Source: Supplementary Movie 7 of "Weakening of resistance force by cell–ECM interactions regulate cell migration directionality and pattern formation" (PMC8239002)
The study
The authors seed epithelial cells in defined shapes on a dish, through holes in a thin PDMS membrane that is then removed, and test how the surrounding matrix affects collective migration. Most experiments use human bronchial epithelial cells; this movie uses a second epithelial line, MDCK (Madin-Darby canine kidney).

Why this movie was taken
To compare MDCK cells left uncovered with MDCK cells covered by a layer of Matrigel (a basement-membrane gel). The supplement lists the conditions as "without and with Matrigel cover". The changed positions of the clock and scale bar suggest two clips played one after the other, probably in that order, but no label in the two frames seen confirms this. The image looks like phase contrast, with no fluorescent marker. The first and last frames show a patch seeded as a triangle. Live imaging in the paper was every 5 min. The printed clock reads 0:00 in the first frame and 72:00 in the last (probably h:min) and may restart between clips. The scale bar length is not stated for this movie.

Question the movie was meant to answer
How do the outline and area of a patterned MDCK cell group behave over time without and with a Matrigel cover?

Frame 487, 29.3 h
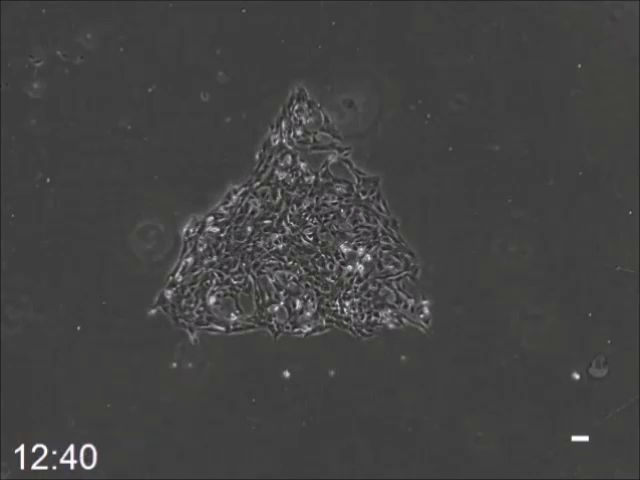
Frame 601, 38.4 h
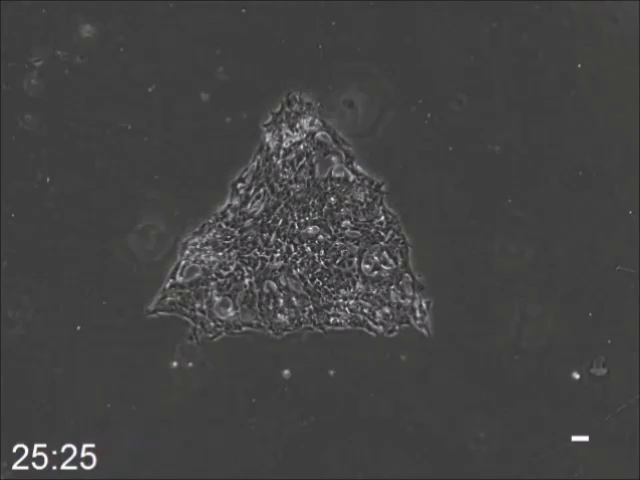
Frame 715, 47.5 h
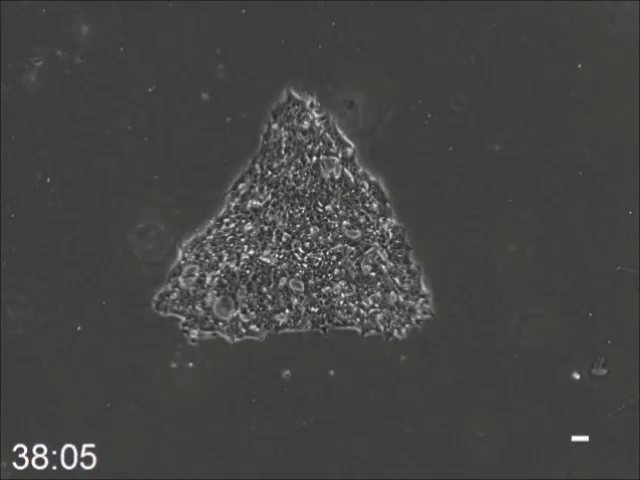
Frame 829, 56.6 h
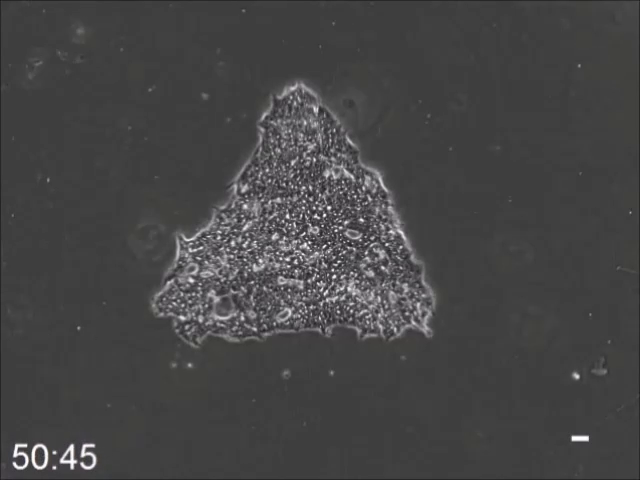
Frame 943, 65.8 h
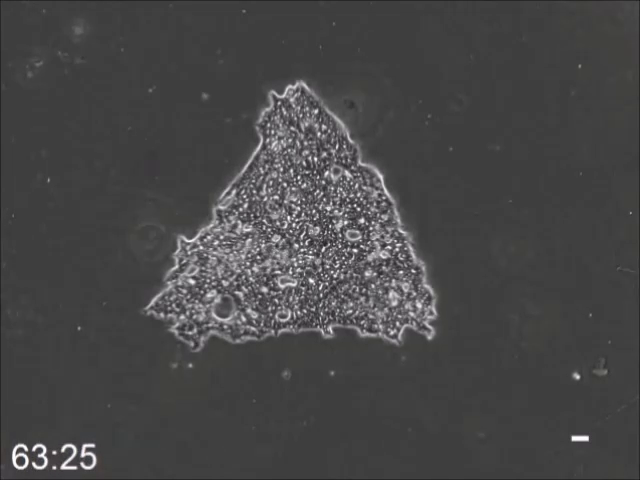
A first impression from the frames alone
A bay enclosed by bridging cells seems to end as a round, sharply rimmed clearing. Frames: from about 6:15 slender cells bridge bays on the advancing flank and enclose cell-free gaps. One gap narrows over many hours to a small irregular remnant by about 44-50 h. In the same place, from about 58-63 h, a compact, rounded, strong-rimmed clearing is present and lasts to 72:00. My notes treated the closing gap and the late clearing separately, but their shared position suggests one structure. Inference: at least some clearings would then start as holes trapped by bridging cells and later become tension-held holes or roofed, fluid-filled spaces, without folding or hollowing. Continuity between the contact-sheet frames is not proven.

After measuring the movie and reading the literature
Trapped gap shrinks, then shows a round hole
In one film of a gel-covered kidney cell sheet, a gap walled in by bridging cells broke into pockets and nearly closed, and a small round clearing at the same place then stayed to 72 hours; whether it is an open hole or has a roof was not tested.

What cannot be shown comes first. Phase contrast does not tell an open hole from a thinly roofed space, and no z-stack or stain of this sheet exists. The pocket's history is weak from 26 to 42 h, where an automatic lineage also loses it.

The first reader saw that a gap enclosed by bridging cells and a later round clearing share one place in a Matrigel-covered MDCK sheet. That is confirmed, and a single structure is likely. At about 8:40 slender cells bridge a bay on the right flank; a neighbouring gap is walled in soon after. Near 27 h cells invade the bay, leaving a small lobe and a slit, while the inner gap narrows. By 35-40 h lobe and gap look joined, so the final pocket cannot be assigned to the bay alone. From 42:00 to 50:26 a dark, ringed pocket is visible in every kept frame, and it persists to 72:00. It is therefore present about 16 h earlier than reported. Its fitted area falls to about 50 square pixels near 49 h and rises to 119 at 72 h, by a ring fit that random points also satisfy.

Stillness is the better test, since cells in the sheet flicker. From 48 h on, none of 200 random sheet points was as still as the pocket floor. Between 26 and 42 h, up to 18% were, so near or brief sealing then is possible. A fixed disc failed in four of 26 windows, which corrects my earlier sparse sampling.

Four late clearings were followed. The lower-left one is the strongest: still in all 26 windows from 20 to 72 h, with no cell seen crossing. The right-hand one can be linked back to 15-22 h. The middle one was not continuous. Only this site had a bridged outer bay. Of 14 gap regions at 15-18 h, 10 were lost by 45 h and three chains reached 72 h in two clearings, an overcount of losses because the detector also loses this site. In 2 of 2 NHBE films under Matrigel, sampled by eye, gaps filled within about 10 h. There is no second MDCK film.

The best reading is a residual gap that failed to heal (65%). MDCK failing to close 100 um non-adhesive gaps is known (PMC4309897). A roofed space would better explain the late enlargement, and the source paper's inverted NHBE polarity makes it conceivable. Rim tension is inferred.

The source paper uses this film for outward spreading; its figure stops at 30 h without mention of holes. What remains new is small: spontaneous gaps, a Matrigel cover and late rounding, in one film. A membrane-marked z-stack would settle roof versus hole.

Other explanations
1. Roofed fluid space (lumen or dome) seeded by the trapped gap, about 20%. For: rounding and enlargement from 50 to 119 px2; in covered NHBE the source paper puts apical Crb3 low and integrin b4 on the gel side. Against: no moving roof cells, still floor; a thin static roof cannot be excluded by phase contrast.
2. Space sealed, then a clearing re-formed at the same place, about 12%. For: 26-42 h stillness is ambiguous (worst 18% of points as still), darkest patch rises to 99, lineage breaks at 39 h. Against: lobe and slit keep their place in the strips. The 44-46.5 h stretch, thought blurred, shows the pocket in every kept frame.
3. Debris, bubble or halo, about 2%: starting bubbles are gone within hours; the pocket follows cell rearrangement.
4. Folding as under collagen, about 1%: outline stays in place.

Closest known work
Nearest, PMC4309897 (opened): MDCK could not close a 100 um non-adhesive gap in about 40 h, with partial closure by overgrowth. Same: stalled MDCK gap of similar size. Left as new: no engineered patch, a Matrigel cover, gaps arising spontaneously, subdivision and late re-enlargement, in one film.
PMC4149355 (opened): MDCK under collagen form lumens by folding from the edge, not when one substrate is collagen-coated glass. Differs: Matrigel, hard dish, no folding.
PMC13469578 (opened): model of spontaneous, sometimes persistent holes in MDCK on soft substrates. Differs: holes open in a confluent sheet.
PMC4231087 (opened): MDCK in Matrigel form single-lumen spheroids; no trapped gaps in the passages read.
PMC4510701 (found, not opened): gap geometry governs closure.

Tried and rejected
Texture segmentation lost the gap after about 36 h. Backward ray tracking is non-specific and jumps lobes. The fixed-disc flicker test looked clean when sampled sparsely but fails in 4 of 26 contiguous windows and includes bright rim; my first statement that it held in every window is withdrawn as evidence for continuity. Automated lineage breaks at this site at 39 h and merges neighbours at lower left. The area census gains false positives after 63 h. Rim brightness as proof of a free edge was rejected for this site. Bright patches in Movie 5 at 95-113 h are not equivalent: bright inside, no visible gap origin.

